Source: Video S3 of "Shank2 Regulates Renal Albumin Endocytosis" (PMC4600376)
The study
The authors ask whether the scaffolding protein Shank2 has a role in how kidney cells handle albumin, using cultured podocytes and intravital imaging of wild-type and Shank2 knockout mice.

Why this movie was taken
It is a wild-type (control) recording, made about 20 min after FITC-albumin injection; a knockout mouse was filmed separately. The mouse, 10 to 16 weeks old, was anaesthetised, with its left kidney exteriorised on a glass-bottom dish. Dyes were given through a jugular catheter: Hoechst (blue, appearing cyan here) marks nuclei; FITC-bovine serum albumin (green) reports injected albumin. Tubules also have some autofluorescence. Single panel, multiphoton, 40x water-immersion lens, 512 by 512 pixels, 85 frames. The methods give one image every 2 s for the intravital series, but the interval for this file is not stated separately, and it is unsure whether the frames step through time only or also through depth. No clock or scale bar is visible in the frames seen.

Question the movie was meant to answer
Where is the injected albumin in the wild-type kidney tissue at about 20 min, and how is it distributed relative to the tubular cells?

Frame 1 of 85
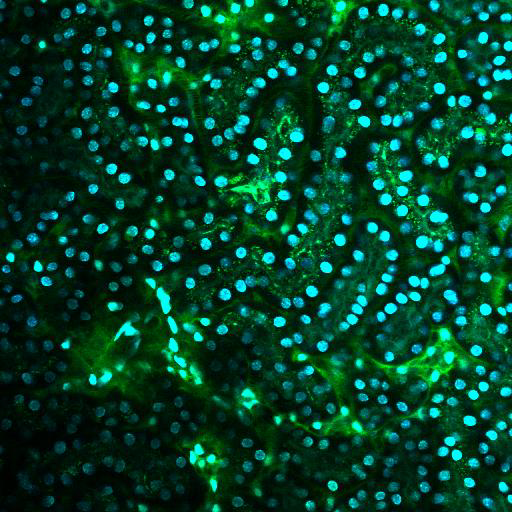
The kidney cortex is packed with tubules, each a single layer of epithelial cells around a lumen, with capillaries and sparse interstitium between them. Plasma albumin is largely held back by the glomerular filter. The fraction that passes is normally captured at the proximal brush border by megalin and cubilin, internalised by endocytosis, and sent mainly to lysosomes, with some reportedly transcytosed back. The study asks whether Shank2, a scaffold protein, influences this handling; this wild-type animal gives the reference state.

About 20 min after injection, FITC-albumin appears to occupy two compartments. It is strong and diffuse in the angular spaces where tubules meet, around small or elongated nuclei that probably belong to endothelial and interstitial cells, consistent with tracer still in plasma or leaked into interstitium. In some tubules it forms fine puncta, concentrated toward the tubule axis between facing rows of nuclei, where brighter branching streaks probably mark the narrow lumen or brush border. This pattern fits apical endosomes loaded with filtered albumin. Neighbouring tubules with closely spaced nuclei carry only a faint haze and few puncta, so they are probably distal or collecting segments with little uptake. Autofluorescent lysosomes could contribute some puncta, and one frame cannot show whether uptake is ongoing.

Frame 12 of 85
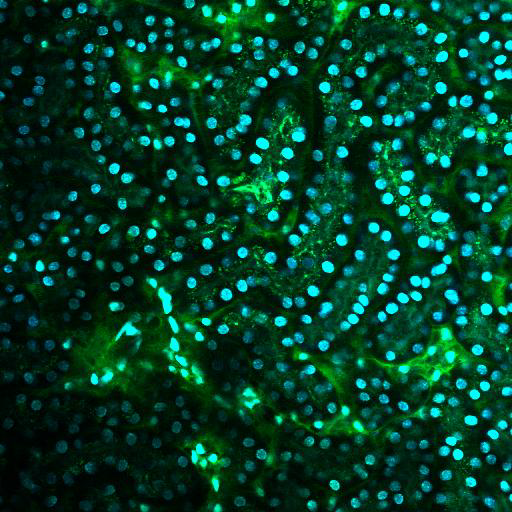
The tubules hold their albumin pattern steady over this interval: puncta still cluster toward the axis of the same segments, and neighbouring segments stay nearly free of them. The same nuclei keep their relative positions and focus, so these frames more likely follow one plane through time than step through depth; the slight shared displacement is tissue motion, probably from breathing or pulse, rather than cell migration.

The bright branching deposit along one tubule axis also keeps its shape. Free albumin in flowing filtrate could look constant if continually replenished, but the fixed outline fits albumin bound at the brush border or held in subapical endosomes somewhat better. If frames are 2 s apart, only about 22 s have passed, whereas delivery to lysosomes generally takes minutes, so little redistribution would be expected. The diffuse albumin between tubules shows no clear clearance either. This stability does not rule out balanced uptake and trafficking, because individual vesicles cannot be followed reliably here.

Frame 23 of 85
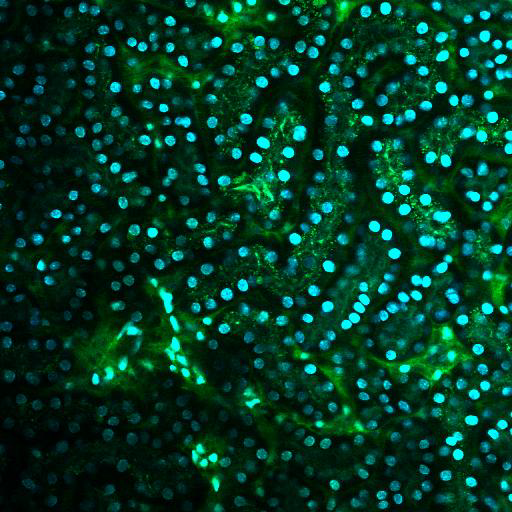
The kidney is drifting slowly through the optical section, so most of the change is anatomical rather than albumin moving. Tubular nuclei fade in some places while neighbours sharpen or appear, little by little over the interval, and the tubule outlines stay put. Epithelial cells could not rearrange like this in seconds. A deliberate depth series seems less likely: alternate frames resemble each other slightly more than neighbouring ones, as expected if a regular movement such as breathing is caught at alternating phases while the tissue creeps axially.

The albumin pattern carries over into this new section. The same segments hold puncta, which supports uptake along those tubule walls, probably proximal, rather than a chance cut through a few vesicles. The closely nucleated tubules still have mainly haze. The diffuse albumin between tubules looks dimmer or narrower in several pockets, as expected when the plane leaves a vessel or interstitial space, so this should not be read as clearance, nor altered puncta as trafficking.

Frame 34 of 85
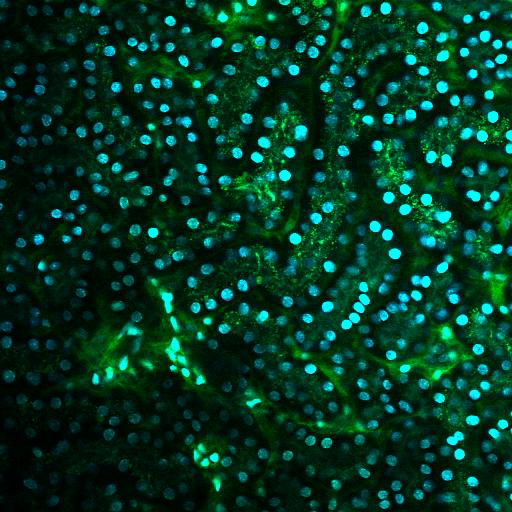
The tubules keep albumin-like signal inside the same segments, and the shifting plane now helps separate its likely locations. The branching deposit on one tubule's axis loses its sharp streaks and becomes fainter and more broken, while discrete puncta stay conspicuous there and in neighbouring puncta-bearing segments. This fits the section leaving a lumen or folded brush border and passing through the apical cytoplasm, where endosomes and lysosomes lie. Endocytosis of the deposit could also break it up, but some nuclei fade or sharpen over the same frames, so changing depth is the simpler explanation.

Between tubules, some narrow diffuse bands become clearer, probably peritubular capillaries entering the plane rather than newly arriving albumin. Another, curving around the outside of a tubule's turn, flickers from frame to frame instead of brightening steadily, which suits a small vessel with passing blood or slight motion. Puncta also lie among the nuclei in some segments, so they are less strictly axial than I first described. Deeper vesicles, an oblique cut or autofluorescent lysosomes could each explain that.

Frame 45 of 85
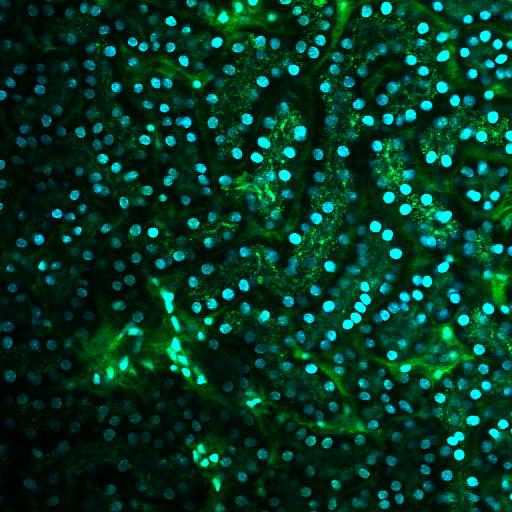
The tubules show no lasting change in where they hold albumin. The same segments keep their puncta, the closely nucleated neighbours keep mainly haze, and the branching axial deposit has nearly the same outline at the start and end. The diffuse albumin between tubules persists without progressive filling or clearing.

The axial drift almost pauses here, and a small cyclic movement stands out. Tissue shifts sideways by a fraction of a nucleus, in alternate directions in successive frames and in bands within each frame, as expected when breathing or another regular motion occurs during scanning. This favours repeated views of nearly one plane.

The diffuse band around one tubule's turn fades and returns more than once while surrounding nuclei keep their focus. Its changes do not follow the alternating tissue motion, so plasma and blood cells passing through a small capillary may contribute, as may slight focus changes; steady draining of albumin would not reverse.

The persistent puncta suggest that albumin taken up earlier is held in endosomes or lysosomes, although autofluorescence may contribute. Over perhaps 22 s, continuing uptake could easily go unnoticed.

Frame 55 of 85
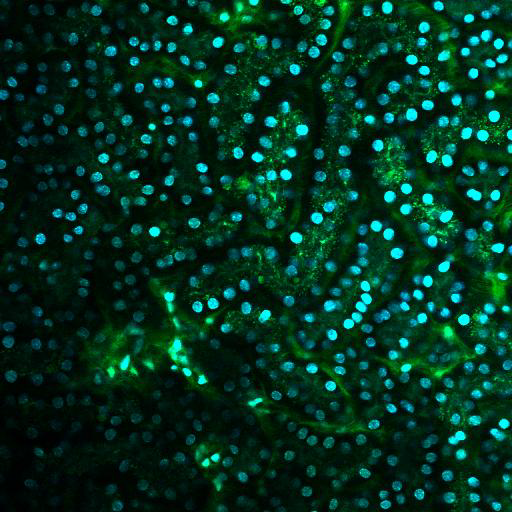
The proximal-type tubules keep their albumin-like puncta in the same segments, while the optical section drifts again after a nearly still period. The branching deposit on one tubule's axis still showed clear streaks at frame 45 and has now shrunk to a blurred patch and a short streak beside persistent puncta. Several tubular nuclei around it dim or come into view over the same frames, so the plane has more likely left a lumen or folded brush border than the cells have internalised the deposit. This change alone cannot exclude endocytosis.

The spaces between tubules support the depth reading. In one interstitial pocket several elongated nuclei fade together with the diffuse albumin around them, while a narrow band between other tubules sharpens. Opposite changes among nearby pockets fit altered depth better than plasma clearance, which should dim vessels together.

The tubule with a tight row of nuclei still shows mainly haze despite these depth changes, which supports a real difference in uptake between segments.

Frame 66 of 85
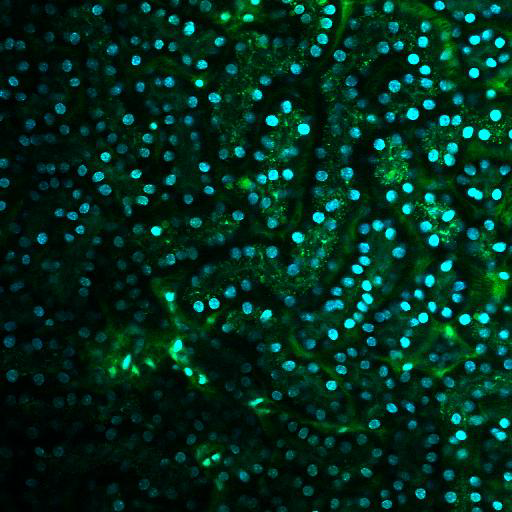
The proximal-type tubules still hold albumin-like signal in the same segments, and most of what differs again comes from the optical section creeping onward. In one segment, the axial streaks give way gradually to a compact bright patch surrounded by puncta. Vesicles merging could produce such a patch, but several tubular nuclei sharpen or fade over the same frames, so an obliquely cut lumen, or a cluster of apical endosomes entering focus, is likelier.

The tubule with the tight row of nuclei provides a useful comparison: more of its nuclear row is now in view, yet its cytoplasm still carries mainly haze. Its shortage of puncta is therefore unlikely to come from depth alone. The haze need not be albumin, because Hoechst background and cell autofluorescence reach the same detector.

Between tubules, one thin band fades while another brightens, so vessels are leaving and entering the plane rather than clearing together. Fine lines beside one bright pocket run nearly parallel to one another, along the probable scan direction, and their spacing varies between frames. Blood flowing during scanning is the likelier source; albumin outlining basal infoldings remains possible.

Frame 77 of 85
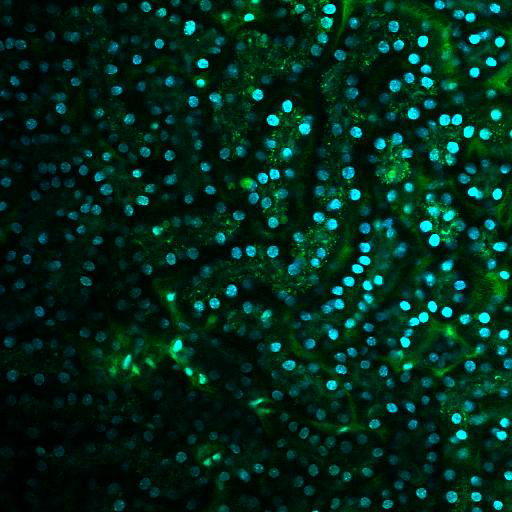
The proximal-type tubules show no visible relocation of their albumin: puncta persist in the same segments, and the compact patch and neighbouring axial streaks also remain. Continued retention in apical endosomes or lysosomes fits this, though uptake balanced by processing could look the same.

The main change is that the section keeps drifting through the tissue. In the tightly nucleated tubule, the nuclei around its turn dim over several frames while those along one side sharpen into a continuous row. Elongated nuclei in the interstitial pockets change less, perhaps because they extend through more depth. No single abrupt shift is needed. The new section through this tubule still shows mainly haze with few puncta, again supporting low uptake there.

The whole field has grown dimmer as the drift continued, but one narrow diffuse band beside this tubule becomes clearer, so the dimming is not a uniform loss of plasma albumin. The fine lines by the bright pocket recur, but their shape and spacing vary between frames, as flowing blood would produce; fixed basal infoldings should hold a steadier pattern.

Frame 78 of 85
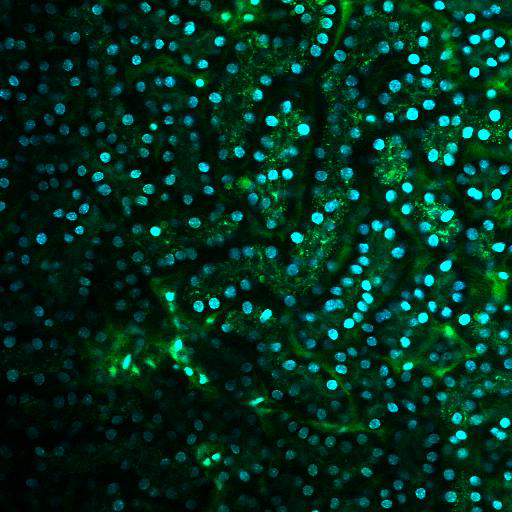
The proximal-type tubules appear in a different section because the kidney has moved axially between two consecutive frames, by far the most abrupt change so far. Tubular nuclei swap focus across the whole field, and the elongated nuclei in the large interstitial pocket regain brightness. Nearly every part of the tissue now resembles its own appearance around frame 63, so the slow drift has partly reversed almost uniformly. A sudden breath, another movement of the animal or refocusing could each do this.

In this section, the same segments show sharper puncta, and one regains short bright streaks beside its nuclei, while the compact patch in its neighbour sits within a broader cluster of puncta. Vesicle delivery or fusion could hardly transform several tubules together in perhaps 2 s, or restore an earlier pattern.

Diffuse albumin in the interstitial pockets brightens, one narrow band strengthens and another disappears. Signal at this regained depth is about as strong as it was 15 frames earlier, which argues that the preceding dimming came mostly from depth rather than albumin clearance or bleaching. The tightly nucleated tubule shows nuclei curving around its turn, enclosing mainly haze, so low uptake holds here too.

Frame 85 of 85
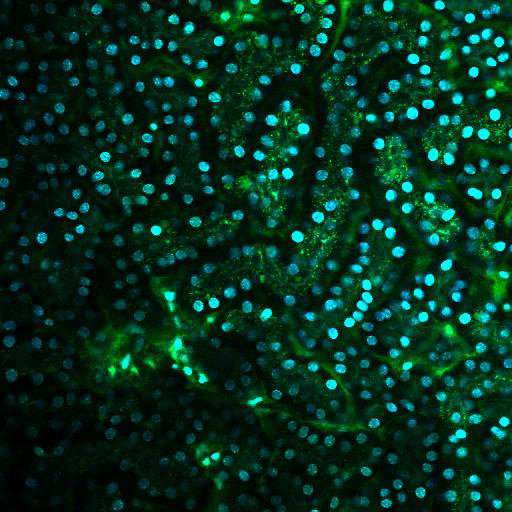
The proximal-type tubules end the recording with albumin-like puncta in the same segments, in clusters between or beside their nuclei. The section moves back further until about frame 82, when part of the branching axial deposit and more of the interstitial pockets return to view, then drifts away again so that both weaken by the end. The deposit's return shows that it had largely left the section earlier, rather than being wholly consumed by endocytosis. The tightly nucleated tubule follows the same movement, and its interior remains mainly haze with a few faint specks, so uptake there looks low rather than strictly absent.

Where the plane matches earlier frames, the last near frame 60, puncta-bearing tubules and diffuse pockets have almost the same brightness as before. No net gain, loss or clearance is measurable over those roughly 25 frames, perhaps 50 s.

Taken together, this wild-type kidney at about 20 min most likely holds filtered albumin in apical endosomes and lysosomes of proximal cells, alongside an extratubular pool. Autofluorescence could add to the puncta. Steady signal does not exclude balanced uptake and transcytosis. Any role for Shank2 needs the knockout comparison.

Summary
Proximal tubule cells normally capture filtered albumin at the brush border by megalin and cubilin and pass it through endosomes to lysosomes, with some transcytosed (PMC9255719). In this wild-type kidney, albumin-like puncta already lie in some tubules at frame 1, next to axial streaks that probably mark brush border or lumen, and the same segments keep their puncta to frame 85. A tubule with tightly spaced nuclei holds mainly haze throughout. Diffuse albumin persists around extratubular nuclei, probably in capillaries and interstitium.

Most changes come from the tissue drifting through the optical section. Frames 1 to 77 move progressively to a new depth, with a near pause around frames 30 to 50, and overall signal falls by about a third. Between frames 77 and 78 almost the whole field jumps back to its appearance near frame 63. It returns to about the frame 53 section by frame 82 and ends near that of frame 60. At matched depth, signal agrees within about 4%, so the dimming is mainly depth, not clearance. Small cyclic movements and this reversal favour time-lapse imaging over a depth series. At 2 s per frame, the recording would last about 2.8 min; no uptake, transport or clearance rate can be read from it.

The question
The movie answers this partly. About 20 min after injection, albumin-like signal is in puncta within some tubules, toward their axes or among their nuclei, and in diffuse pockets between tubules. Frames 1 and 23 best show the axial streaks and extratubular pools; frames 55 and 85 best show puncta. This fits apical capture and vesicular storage by proximal cells, with tracer remaining in plasma or interstitium. In other live mice, filtered lactoglobulin was taken up in the early proximal segment within 10 min, before its degradation began (PMC9522658), so stored signal at 20 min is plausible.

The companion recordings limit this reading. The knockout at 20 min has far fewer bright puncta, so much of the punctate signal here probably depends on albumin. But its diffuse extratubular signal is also much weaker, so different delivery or detection could contribute. In the earlier wild-type recording, axial streaks and specks are visible before albumin appears in vessels, so streak shape alone does not identify albumin. Without membrane, lysosome or segment markers, the movie cannot separate lumen from brush border, or endosome from lysosome. It also cannot show transcytosis, or what Shank2 does.

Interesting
Neighbouring tubules differ in puncta. The tightly nucleated tubule stays hazy at several depths, so it probably belongs to a distal or collecting segment with little uptake. I am moderately confident of the difference, less so of the identity. Its haze is probably largely Hoechst background: in the earlier wild-type recording tubular haze rises with Hoechst, before albumin arrives. Staining the same field for megalin and distal markers, with single-dye controls, would test it.

Diffuse albumin surrounds clusters and a chain of bright, often elongated extratubular nuclei. These could be vessel walls with leaky surroundings, or interstitial cells holding albumin; endogenous albumin has been detected in mouse renal interstitial cells (PMC4395387). Confidence is low, because Hoechst bleed-through contributes at the nuclei. A large vascular dextran, endothelial and macrophage reporters, and single-dye controls would separate these.

Fine lines lie beside one extratubular pocket in several frames. Their spacing varies and they run nearly parallel to the probable scan direction, while vessels in the companion recordings carry similar stripes, so blood flow during scanning is likelier than albumin in basal infoldings. Confidence is moderate to low. Rotating the scan direction and adding a basolateral membrane label would distinguish them.

